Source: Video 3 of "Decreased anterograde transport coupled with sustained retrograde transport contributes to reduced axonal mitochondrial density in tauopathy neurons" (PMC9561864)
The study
The authors express GFP, GFP-tagged wild-type human tau or GFP-tagged tau with the disease-associated P301L mutation in primary cortical neurons from E16-18 mouse embryos, and ask whether and how tau affects the movement and distribution of mitochondria in axons. Kinesin motors carry mitochondria away from the cell body; dynein carries them towards it.

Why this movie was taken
It is captioned as a neuron expressing GFP-Tau P301L with DsRed-Mito, which labels mitochondria (red). Only a red signal is seen in the two frames supplied. Video 2 has the same caption, so one of the two may be mislabelled (possibly wild-type tau). The strip is a single panel along a length of axon. In the paper's kymographs, rightward is anterograde (away from the cell body) and leftward retrograde; the movie is presumably oriented the same way. Imaging was on a confocal microscope with a 63x oil lens, 100 frames at 5 s intervals; this file has 26 frames, so its time step is uncertain. No clock or scale bar is visible.

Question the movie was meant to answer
Do mitochondria in this axon move or stay in place, and if they move, in which direction?

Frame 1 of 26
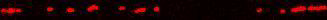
This stretch of cortical axon holds a row of separate mitochondria, which make ATP and buffer calcium far from the cell body. DsRed-Mito shows only these organelles; the axon membrane, the microtubules and the GFP-tau are not visible. In axons generally, microtubules point their plus ends outward. Kinesin-1, linked to mitochondria through Miro and TRAK adaptors, carries them anterograde, dynein carries them back, and anchors such as syntaphilin hold many in place. Tau binds the same tracks and in purified systems hinders kinesin more than dynein. P301L weakens tau's microtubule binding and promotes aggregation, so it could alter transport in more than one way. The movie tests whether these mitochondria move, and which way, though the uncertain caption leaves open which tau is expressed.

At the start the mitochondria are unevenly spread. Short, rounded ones and longer ones or tight clusters lie along the presumed cell-body side, then nearly a third of the segment holds no clear mitochondrion, and two small ones and two elongated ones or clusters occupy the presumed distal end. Gaps are common in axons, so this one need not mean a transport defect. One frame cannot separate anchored from travelling mitochondria, but any that enters the empty stretch should be easy to follow.

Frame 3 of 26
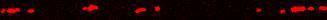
Two populations now separate: most mitochondria stay put, while a few small ones move fast enough to change position between frames. The large mitochondria or clusters, the pair bordering the empty stretch and the two small ones beyond it hardly shift, as expected if they are anchored or have no engaged motor.

Three small mitochondria leave their starting places on the presumed cell-body side. The two nearer the soma first converge: one elongated signal lies between their old sites with about the brightness of both, so one has probably stepped outward and the other inward. Then a single small one sits nearer the soma, most simply a retrograde run, probably by dynein. The other is no longer separate. A new projection on the soma-facing side of the neighbouring cluster could be that missing one arriving anterogradely, or the third passing through the cluster retrogradely; the jumps are too long to assign identities.

At the distal end, a small mitochondrion becomes distinct between two larger ones, so apparent lengthening and shortening there probably reflects overlap, not fusion or fission. Nothing visibly enters the empty stretch.

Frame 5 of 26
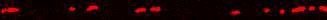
Retrograde transport continues, and a mitochondrion has now entered the empty stretch from its distal edge. The small mitochondrion at that edge first gives a larger, brighter signal; next, one elongated mitochondrion lies well inside the gap while a small one remains slightly distal to the old position. Most simply, a dynein-driven mitochondrion, possibly released from the thinning distal cluster, passed the resident on its way toward the soma. The two could instead have exchanged roles, or one could have divided. The gap can therefore be entered and is not a dead zone for transport.

Nearer the soma, the projection on the cluster separates as a small mitochondrion that moves retrogradely, then slows, supporting the retrograde reading. The small one beyond it disappears, perhaps passing into the soma-side cluster. The distal member of the pair bordering the gap lengthens toward its neighbour, from stretching or an unseen arrival. The larger mitochondria still hold position, consistent with anchoring.

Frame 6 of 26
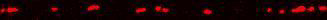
Retrograde transport is now clearest in the formerly empty stretch, where the elongated mitochondrion has moved well toward the soma and, with no other in the gap to confuse it with, can be followed securely. It covers about as much ground as its presumed entry step, as expected of a sustained run, probably dynein-driven, along an unobstructed track. Nearer the soma, the small mitochondrion that had slowed travels retrogradely again, covering about two-thirds of that distance, so its slowing was a pause rather than anchoring.

The distal member of the pair bordering the gap now resolves into two mitochondria: its soma-facing extension is gone and a small one sits on its distal side. Since that extension appeared first, an arrival from the soma side passing through anterogradely, probably on kinesin, fits best; division or a shared nudge remains possible. The small distal mitochondria shift little and the large ones hold position, as before.

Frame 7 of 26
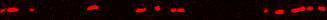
Retrograde and anterograde traffic now meet at the soma-side edge of the gap. The elongated mitochondrion continues its probably dynein-driven run toward the soma, leaving the middle of the gap, and two mitochondria now lie close together at this border. Its likely partner is the small mitochondrion that had just appeared distal to the resident: that site is now empty, so it has probably moved a short way outward, which strengthens the kinesin reading over a shared nudge. The two may have swapped order, and division of the incoming mitochondrion is not excluded. Their touching signals do not show fusion.

Nearer the soma, the small traveller covers another long retrograde step, consistent with a resumed run. At the distal edge, the more distal of the two small mitochondria gives a longer, brighter signal while the neighbouring cluster thins. The same sequence preceded the first entry, so a second mitochondrion may be arriving from that cluster. The large mitochondria still hardly move.

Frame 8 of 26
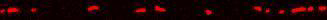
Anterograde and retrograde traffic now separate. The two mitochondria that met at the soma-side edge of the gap have parted: one sits well out in the formerly empty stretch, while the small resident nearer the soma has gained a bright distal extension. Most simply, the outgoing mitochondrion continued on kinesin, as its earlier outward steps suggested, and the incoming one continued on dynein until it overlapped the resident. Opposite movers can thus use the same segment, though an exchange of direction during contact is possible. An arrival from the distal side would need a much longer jump.

At the distal edge, the longer signal resolves into a small mitochondrion left in place and an elongated one beyond its small neighbour, entering the gap. This supports the predicted second retrograde arrival. The small traveller nearest the soma has nearly stopped, so its run is again interrupted, while the large mitochondria remain in place.

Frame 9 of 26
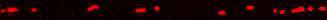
Opposite transport now continues within the same stretch of axon. The mitochondrion that left the soma-side border travels further outward, probably on kinesin, though by a much shorter step than the one that took it into the gap. This second outward step makes an arrival from the distal side less likely. The elongated mitochondrion moves retrogradely into the gap, probably on dynein, so the two are converging and may soon meet.

At the distal edge, the small resident at the border has left its site, and a small mitochondrion now lies beside its more distal neighbour. A short anterograde move fits best, so this resident was probably paused rather than firmly anchored, though the loss of one mitochondrion and arrival of another is possible.

The mitochondrion on the soma side of the gap loses its distal extension, while its proximal neighbour looks slightly fuller. The retrograde traveller has probably moved on to overlap that neighbour, but overlap cannot be told from fusion. The small traveller nearest the soma remains paused, and the large mitochondria hold position.

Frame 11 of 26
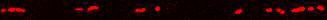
The retrograde traveller that had seemed to merge with the resident on the soma side of the gap now emerges intact. A thin elongated mitochondrion appears between that resident and the next cluster toward the soma, then beyond that cluster, in two long, similar steps. This favours overlap over fusion in the last note, and shows a sustained run, probably on dynein, past anchored mitochondria. Nearer the soma, the small traveller resumes its retrograde run and comes to lie against the soma-side cluster.

In the gap, the outward mover advances again, probably on kinesin, while the incoming elongated mitochondrion pauses, leaving them nearly touching. They then separate, one lying near the meeting point and the other closer to the distal edge. The soma-side one is elongated, so the two most likely passed each other, but the incoming one could instead have reversed while the outward mover stalled. The large mitochondria remain in place.

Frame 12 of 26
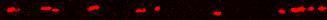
Both directions of transport resume, supporting the passing interpretation in the gap. The elongated mitochondrion on the soma side of the recent meeting takes a long retrograde step, probably on dynein, into the middle of the gap. Its smaller partner disappears from its site, and the cluster at the distal edge looks slightly fuller, so the partner probably continued outward on kinesin and now overlaps a resident there. Reversal of both movers is now less likely.

Nearer the soma, the thin traveller leaves its place beside the anchored cluster. An elongated mitochondrion and a small one now lie close together in the previously empty interval ahead of it. The small one, on the distal side, matches the traveller in brightness and in step length. The soma-side cluster has shortened and lost over a third of its signal, about as much as the elongated one carries, so this one most simply left the cluster anterogradely, probably on kinesin. The pair would then be passing each other, although exchanged identities or a change in shape cannot be excluded. The small signal at the very edge of the field is also gone and probably left retrogradely. The other large mitochondria stay put.

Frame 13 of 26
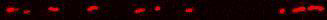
Retrograde transport continues at a steady pace in the gap. The mitochondrion there takes another long step toward the soma, probably on dynein, and approaches the resident at the soma-side border. Two successive long steps after its pause suggest a resumed run.

Nearer the soma, the close pair separates. A small mitochondrion now lies just distal to the soma-side cluster, and an elongated one sits slightly distal to where the elongated member was, with its size and brightness unchanged. The small one has therefore most simply passed it retrogradely, in another long step like the traveller's earlier ones, while the elongated one edged anterogradely. This supports the small one as the traveller and the elongated one as the outward mover.

At the distal edge, the large cluster thins while the two signals beyond it become one longer signal. The outward mover has probably passed through the cluster, still on kinesin, though a resident's shift could contribute. The other large mitochondria remain in place.

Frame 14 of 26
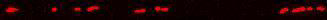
The retrograde run across the gap is almost complete. The mitochondrion takes another long step toward the soma, probably on dynein, and now lies against the distal side of the resident at the soma-side border. A faint constriction still divides their signals, so this is contact, with no evidence of fusion. If the run continues, it should pass this resident as the earlier traveller did.

Nearer the soma, the elongated outward mover gives way to two small mitochondria, one left at its site and one against the next anchored cluster. Together they carry about the brightness the elongated one had, so it was most simply two mitochondria travelling together, or one that divided, and one has now moved on anterogradely, probably on kinesin. The small retrograde traveller beside the soma-side cluster vanishes and has probably joined that cluster. Both could instead have stepped outward together, but then the elongated one would have to lose more than half its signal.

At the distal edge, the long signal resolves into two mitochondria, favouring overlap. The border resident's signal lengthens, a change that preceded both earlier entries, so a third may be arriving. The large mitochondria hold position.

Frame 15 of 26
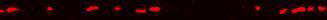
A third mitochondrion now enters the gap retrogradely, as the lengthened border signal suggested. A small one lies well inside the distal edge and the resident is compact again, so overlap followed by separation, probably dynein-driven, fits better than stretching. The earlier traveller passes the resident at the soma-side border: the extra signal that lay on the resident's distal side now lies on its soma-facing side, and the pair is still about twice as bright as the resident alone. It was slowed or halted there, since this step is less than half its previous ones.

Nearer the soma, the small mitochondrion against the anchored cluster disappears and one of similar size appears beyond the cluster's distal side. It has most simply passed through anterogradely, probably on kinesin, in a longer step than any other mover has taken, so a mitochondrion released from a neighbouring cluster is also possible. The gap traveller is not a candidate, because it is still beside the border resident. A signal at the soma-side edge of the field fits the mitochondrion lost last time leaving retrogradely, but an arrival from the soma is possible. The compact mitochondrion nearby edges retrogradely, while the large ones remain in place.

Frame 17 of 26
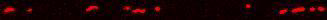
Retrograde transport continues in short bursts. The compact mitochondrion between the soma-side cluster and the next anchored one takes a long step toward the soma, then stops short of the cluster. The third mitochondrion in the gap takes a shorter retrograde step, then also halts. Both probably ride dynein and pause, with no visible mitochondrion blocking them. The small signal at the soma-side edge is gone and the cluster beside it is not longer, so it most likely left the field retrogradely.

At the soma-side border of the gap, the resident shrinks to a small compact signal, so the earlier traveller has now moved on toward the soma. The next mitochondrion toward the soma then lengthens on its soma-facing side, and a small one lies close by. That small one could be the traveller emerging, with the small mitochondrion that had passed the anchored cluster now hidden or causing the lengthening; or it could be that same small mitochondrion, which first edged retrogradely and then reversed outward, while the traveller causes the lengthening. The large mitochondria and distal group hold position.

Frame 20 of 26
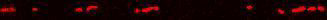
The retrograde traveller regains speed and separates from the mitochondria on the soma side of the gap. A thin, elongated mitochondrion appears against the distal side of the next anchored cluster, then on its soma side. This is a fast run, probably on dynein, past a second stationary group. The mitochondria left behind regroup as a small one beside a compact one. Either the small one seen earlier was the traveller and the longer signal separated into two, or the traveller was the extension and the small one moved outward. The compact one then lengthens distally to touch the border resident, through stretching or an outward-moving neighbour; fusion is not shown.

The small mitochondrion near the soma edges anterogradely and stops, a minor reversal. The soma-side cluster suddenly reaches the field edge, so one mitochondrion may be entering or leaving. The third mitochondrion in the gap remains paused despite open axon ahead, so its halt is not caused by a visible mitochondrion. Most large mitochondria stay anchored.

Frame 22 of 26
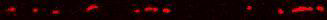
Transport now runs in both directions from the mitochondria that had regrouped on the soma side of the gap. A mitochondrion separates on the distal side of the border resident and stops at the edge of the empty stretch. The gap's only other occupant, the paused third mitochondrion, has not moved, so this one came from the soma side. The crowded signal there loses about what the newcomer carries, which favours an outward-moving neighbour, probably on kinesin, over stretching, though the resident could have been the one to leave. The former elongated resident now stays as a small and a larger mitochondrion with a gap between them, so it has divided or two that overlapped have parted.

The retrograde traveller, probably on dynein, moves away from the second anchored cluster in two unequal steps, both shorter than the one that carried it past. It thus slows in open axon and only partly recovers, so its speed is not set by crowding alone. Nearer the soma, the signal at the field edge separates from the cluster and then disappears, leaving the cluster with about half its signal, most simply because a mitochondrion left retrogradely. In the distal group, one mitochondrion shifts slightly against its larger neighbour; most others stay anchored.

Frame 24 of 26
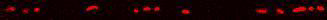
Opposite transport now occupies both ends of the gap. The mitochondrion that had stopped at its soma-side edge travels outward in two similar steps, probably on kinesin. This sustained movement supports a true anterograde run over stretching or a nudge.

At the distal edge, the border resident extends toward the soma as the large cluster beyond it loses its distal part, leaving a separate small mitochondrion. The resident then turns compact and an elongated signal lies inside the gap. This is most simply a fourth retrograde entry. The paused third mitochondrion leaves its site in the same step, and with none in the open gap nearby, it has probably reversed outward and overlaps the newcomer or the resident. Its pause was therefore not stable anchoring.

Nearer the soma, the retrograde traveller approaches the small mitochondrion there, and one then lies on each side of that approach point. It probably passed the small one, still on dynein, though it could instead have taken that site as the other moved on. The large mitochondria stay anchored.

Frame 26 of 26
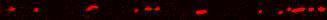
Retrograde and anterograde traffic meet once more in the gap. The fourth entrant takes a long step toward the soma, probably on dynein, as a thin, dim mitochondrion, leaving a small one where both had formed a single signal. That small one is probably the third mitochondrion, supporting its overlap with the newcomer, though division is possible. The outward mover meanwhile takes two more anterograde steps, each much shorter than the entrant's; the newcomer then vanishes and the outward mover's signal becomes longer and brighter. They probably overlap in passing, with no evidence of fusion.

At the distal edge, a small mitochondrion appears on the soma side of the border resident, then one lies beyond it against the large cluster while the resident keeps only about half the signal. Since the third mitochondrion stays in the gap, this one was most simply a partner overlapping the resident that has moved past it anterogradely, though it could have emerged from the cluster. Near the soma, the traveller disappears; the cluster's soma-facing tail persists, then goes, consistent with retrograde exit.

Overall, this axon has many stationary mitochondria and a small mobile set travelling both ways, with retrograde runs most conspicuous. One axon cannot show tau's effect.

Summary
This axon combines a mostly stationary set of mitochondria with a small mobile set. Anchored mitochondria can supply ATP and buffer calcium locally, while motors redistribute the others, probably dynein toward the soma and kinesin outward. Timing is given in frames because the interval is uncertain.

By frame 3 small mitochondria have left their places while the larger ones stay. Four retrograde entries then reach the empty stretch from its distal edge, at about frames 5, 8, 15 and 24. The first two cross it by about frames 8 and 14-15, and probably continue past anchored neighbours. The third pauses at frames 16-23, then probably reverses outward. Two anterograde mitochondria enter from the soma side, at about frames 6-8 and 21-23. The first appears to pass a retrograde traveller around frame 11 and reach the distal cluster by frame 12; the second meets the fourth entrant near frame 26. Nearer the soma, an elongated signal, probably two mitochondria, leaves the soma-side cluster outward at frame 12, and one of them probably passes the next anchored group by frame 15. Most anchored groups still stand at the end, but the soma-side cluster has shrunk to a single short signal.

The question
Both occur: most of the large mitochondria or clusters stay in place, while several smaller or elongated ones move in both directions. Retrograde runs are more conspicuous, with four entries into the empty stretch against two anterograde ones. Retrograde steps in open axon are also mostly long, whereas the second outward crosser advances only about a third as far per frame; the first outward crosser, however, took some steps as long as the retrograde ones.

The movie answers clearly that some move and others stay. The best evidence is frames 5-7 and 12-14 for retrograde motion and frames 22-25 for anterograde motion. It answers direction only partly, because the orientation is presumed and jumps between frames often blur identities in crowded regions. It does not show how tau or P301L affects transport: the GFP-tau is not visible and the caption may be wrong. The paper's GFP-only movie also has stationary mitochondria and runs in both directions, including an outward run with long steps, but it too is one axon. In cortical neurons from P301L knock-in mice, about 80% of axonal mitochondria were stationary and neither direction nor speed changed, although there were fewer of them (PMC4684147). That is expression at normal levels, so overexpressed tau may act differently.

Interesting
1. The third mitochondrion stops in apparently open axon at frames 16-23. Local calcium acting through Miro, a microtubule end, a tau patch or balanced opposing motors could halt it. The pause is fairly certain, its cause unknown. Imaging calcium, microtubules and GFP-tau at pause sites, with faster sampling, would test this.

2. Clusters may act as depots that release travellers. The soma-side cluster loses about three-quarters of its signal, while a neighbouring anchored group loses about a third, probably by bleaching; its largest drops, at frames 12 and 21-22, coincide with mitochondria leaving it. Retrograde entries likewise emerge repeatedly beside the distal group, though travellers there may simply pass through from farther out. The loss is fairly sure, regulated release is a guess. Photoactivating mitochondria in a cluster, with a synaptic marker and syntaphilin knockdown, would distinguish these.

3. Mitochondria merge optically and then separate, notably at frames 9-11 and 14-17, and one elongated resident beside the gap resolves into two at frame 19 and stays so. Passing is likely for the travellers, but brief "kiss-and-run" fusion could exchange contents, and the resident may have divided; stationary and moving axonal mitochondria both fuse and divide in fly neurons (PMC4705540). I am moderately confident in passing and cannot judge exchange or division. Photoactivatable matrix GFP in one partner would reveal transfer; in tau-expressing neurons, a spectrally separate matrix label would be needed.

